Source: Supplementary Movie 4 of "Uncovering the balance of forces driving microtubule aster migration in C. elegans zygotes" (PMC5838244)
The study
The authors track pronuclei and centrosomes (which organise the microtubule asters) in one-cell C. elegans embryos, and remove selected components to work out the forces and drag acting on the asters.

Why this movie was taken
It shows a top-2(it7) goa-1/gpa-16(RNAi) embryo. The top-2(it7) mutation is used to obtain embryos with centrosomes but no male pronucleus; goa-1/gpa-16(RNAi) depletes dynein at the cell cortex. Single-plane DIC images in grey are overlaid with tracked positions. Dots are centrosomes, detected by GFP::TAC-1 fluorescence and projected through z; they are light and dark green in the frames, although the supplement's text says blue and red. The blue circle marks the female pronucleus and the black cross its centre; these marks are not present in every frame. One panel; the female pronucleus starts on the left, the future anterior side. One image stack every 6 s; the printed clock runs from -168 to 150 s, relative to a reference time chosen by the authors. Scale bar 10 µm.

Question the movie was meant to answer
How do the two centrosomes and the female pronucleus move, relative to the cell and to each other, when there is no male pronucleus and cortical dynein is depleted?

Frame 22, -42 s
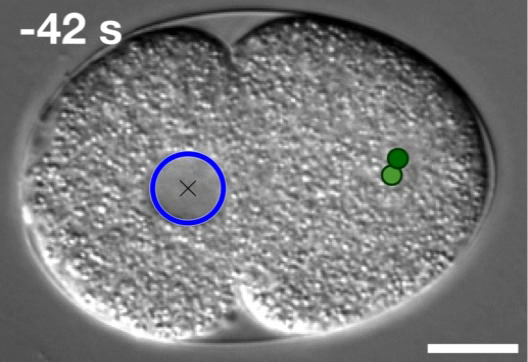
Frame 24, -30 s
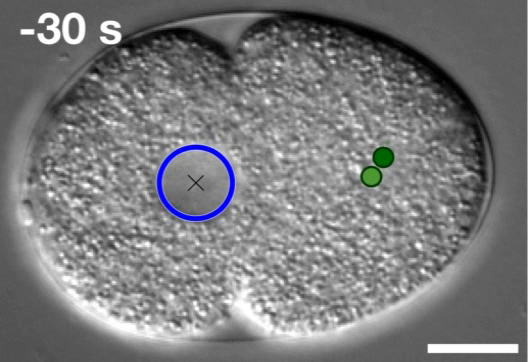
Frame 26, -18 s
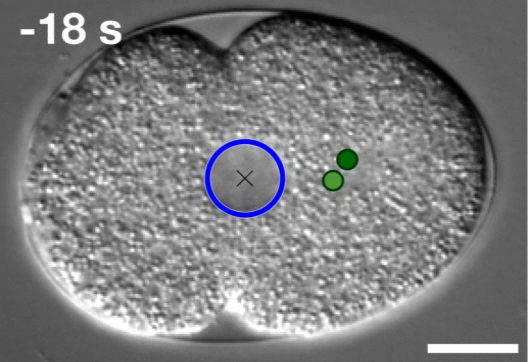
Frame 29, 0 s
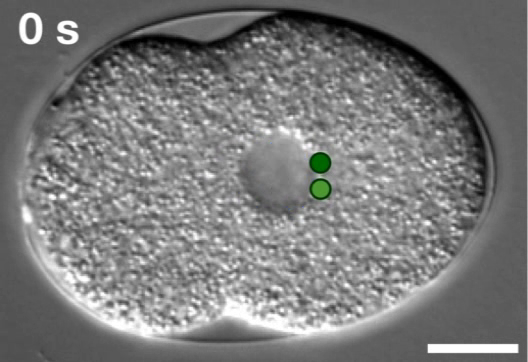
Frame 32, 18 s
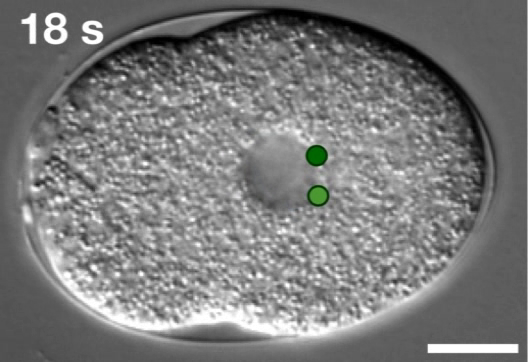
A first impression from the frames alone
The final approach switches on within one 6 s interval. Seen: pronuclear displacement jumps from under 1 µm to about 2.7 µm per 6 s at -30 to -24 s, then stays near that value instead of continuing to rise. The centrosomes speed up in the same interval. At onset the pronuclear centre is about 20 µm from the asters. Inference: steady microtubule lengthening alone should give a graded rise; a step followed by a plateau suggests a threshold, such as cooperative dynein capture of several microtubules, or a load-limited state suddenly becoming motor-limited. A cell-cycle-timed activation is also possible, since the furrow begins to open at about the same time.

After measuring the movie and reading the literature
Egg pronucleus abruptly starts its fast approach
In one worm embryo out of three measured, the egg's nucleus drifts slowly toward the two centrosomes, then goes about five times faster from one 6-second frame to the next and holds that speed for 18 seconds; the other two speed up gradually or in bursts, and the cause of the sudden start was not tested.

When sperm and egg nuclei unite in the worm zygote, dynein on the egg (female) pronucleus is thought to walk along microtubules from the centrosomes and draw the two together. The first reader saw this final approach switch on within one 6 s frame.

First, what could not be tested: the cause. No movie shows microtubules or dynein, none is faster than 6 s, and only one top-2 embryo is available. And the abrupt form is seen in 1 of 3 embryos.

In that embryo it is real. The pronucleus moved 0.55 µm per frame up to -30 s, then 2.75, 2.86 and 2.52 µm, then slowed on contact. An independent search for the nuclear disc reproduced the jump; the eggshell and most cytoplasm stayed nearly still and the clock is continuous. Step-like models beat ramp, exponential and distance-law models. The paper's average speed-distance curve, sampled every 6 s, gives a largest change of 0.5 µm between steps, against 2.23 µm here, though a steeper law in this embryo is not excluded. The centrosomes do not match a simple switch: they accelerate a frame earlier and slow through the pronuclear plateau.

The other two embryos count against a general switch. The control accelerates over about three frames; goa-1/gpa-16(RNAi) surges, nearly stops, then surges again, and an exponential fits it better than a step. Sustained onset at about 20.5, 17 and 16 µm, across three genotypes, does not support a fixed contact distance. By eye, furrow regression and fast approach are not locked together. The zyg-12 movie has no fast phase, but its asters never came closer than 22.7 µm.

The most likely cause, inferred at about even odds, is ordinary: a few dynein-microtubule links (eight to nine motors at peak by the authors' estimate) form stochastically, and here enough formed within one frame. A graded pull that steepens as the bodies approach remains a serious rival.

The paper names the slow and fast phases and their cause, and plots smooth averages. Its Supplementary Fig. 5a shows 10 individual tracks, at least two sharply kinked by eye, at different times before meeting. I found no comment on this, and searches found no single-embryo onset analysis.

I score this as one real instance of a known transition. What is left as new is small: the smooth published curve may partly hide sudden onsets. Re-aligning the existing individual tracks on their own onset, then faster imaging with labelled microtubules, would settle it.

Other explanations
1. Graded, distance-dependent pull made steep by mutual approach (about 32%). FOR: the mean over 10 top-2 embryos rises smoothly from about 0.10 to 0.36 µm/s between 24 and 14 µm (Fig. 4d); the goa-1/gpa-16 movie is fitted best by exponential laws; the control fits a ramp about as well as a step; the centrosomes here rise over two intervals. AGAINST: a check, and the falling speed before onset here.
2. Fixed-distance contact threshold (about 10%). FOR: onset near 20 µm lies on the steep part of Fig. 4d. AGAINST: sustained onset at about 20.5, 17 and 16 µm in three embryos of three genotypes, with a false start at 23 µm in one. The peer-review file gives microtubule growth of 0.7-1 µm/s, spanning the embryo in 50-70 s, so microtubules probably reached the pronucleus earlier (inference).
3. Cell-cycle switch (about 6%). FOR: furrow regresses at about this time here. AGAINST: by eye only, the control's lower furrow is still deep after meeting, and in goa-1/gpa-16 the lower furrow has gone by -24 s. Clock zero is set at meeting, so timing cannot be tested cleanly; nuclear envelope breakdown is not in the movies.
4. Drift, flow or tracking artefact (about 2%): rejected by a check. Movement in depth is untested because positions are z-projections.

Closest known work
PMC5838244 (source, opened): nearest. Same experiment, same slow-to-fast transition, same mechanism, individual tracks plotted. Left as new: only the measured one-interval step and plateau in 1 embryo, and the mismatch with the mean curve.
PMC7072840 (review, passages read): female pronucleus captured by front microtubules and moved by dynein; no onset kinetics in those passages.
PMC5552355 (passages read): C. elegans pronuclei tracked every 10 s and averaged; mutual pulling by dynein endorsed; no individual step in those passages.
PMC3360769 (passages read): theory of aster contact with the female pronucleus; no worm data.
PMC7759381 (abstract only, not opened): burst of dynein-dependent inward organelle movement at the growing aster edge in frog extract.

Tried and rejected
Skipped or repeated frames, circle mis-tracking, shell drift and bulk flow: rejected. A general one-interval step: rejected, 0 of 2 other meeting movies; step about tied with ramp and sigmoid in the control (-45.8, -44.7, -45.1), worse than exponential in goa-1/gpa-16 (-32.2 against -35.2 in time and -35.8 in distance). In goa-1/gpa-16 the largest step-to-step change was 1.45 µm; in the control 0.99 µm, and that was outside the final approach. Constant distance: not supported. Constant timing: not testable. Centrosome plateau: rejected. A first crop of Supplementary Fig. 5 missed the panel and was redone.

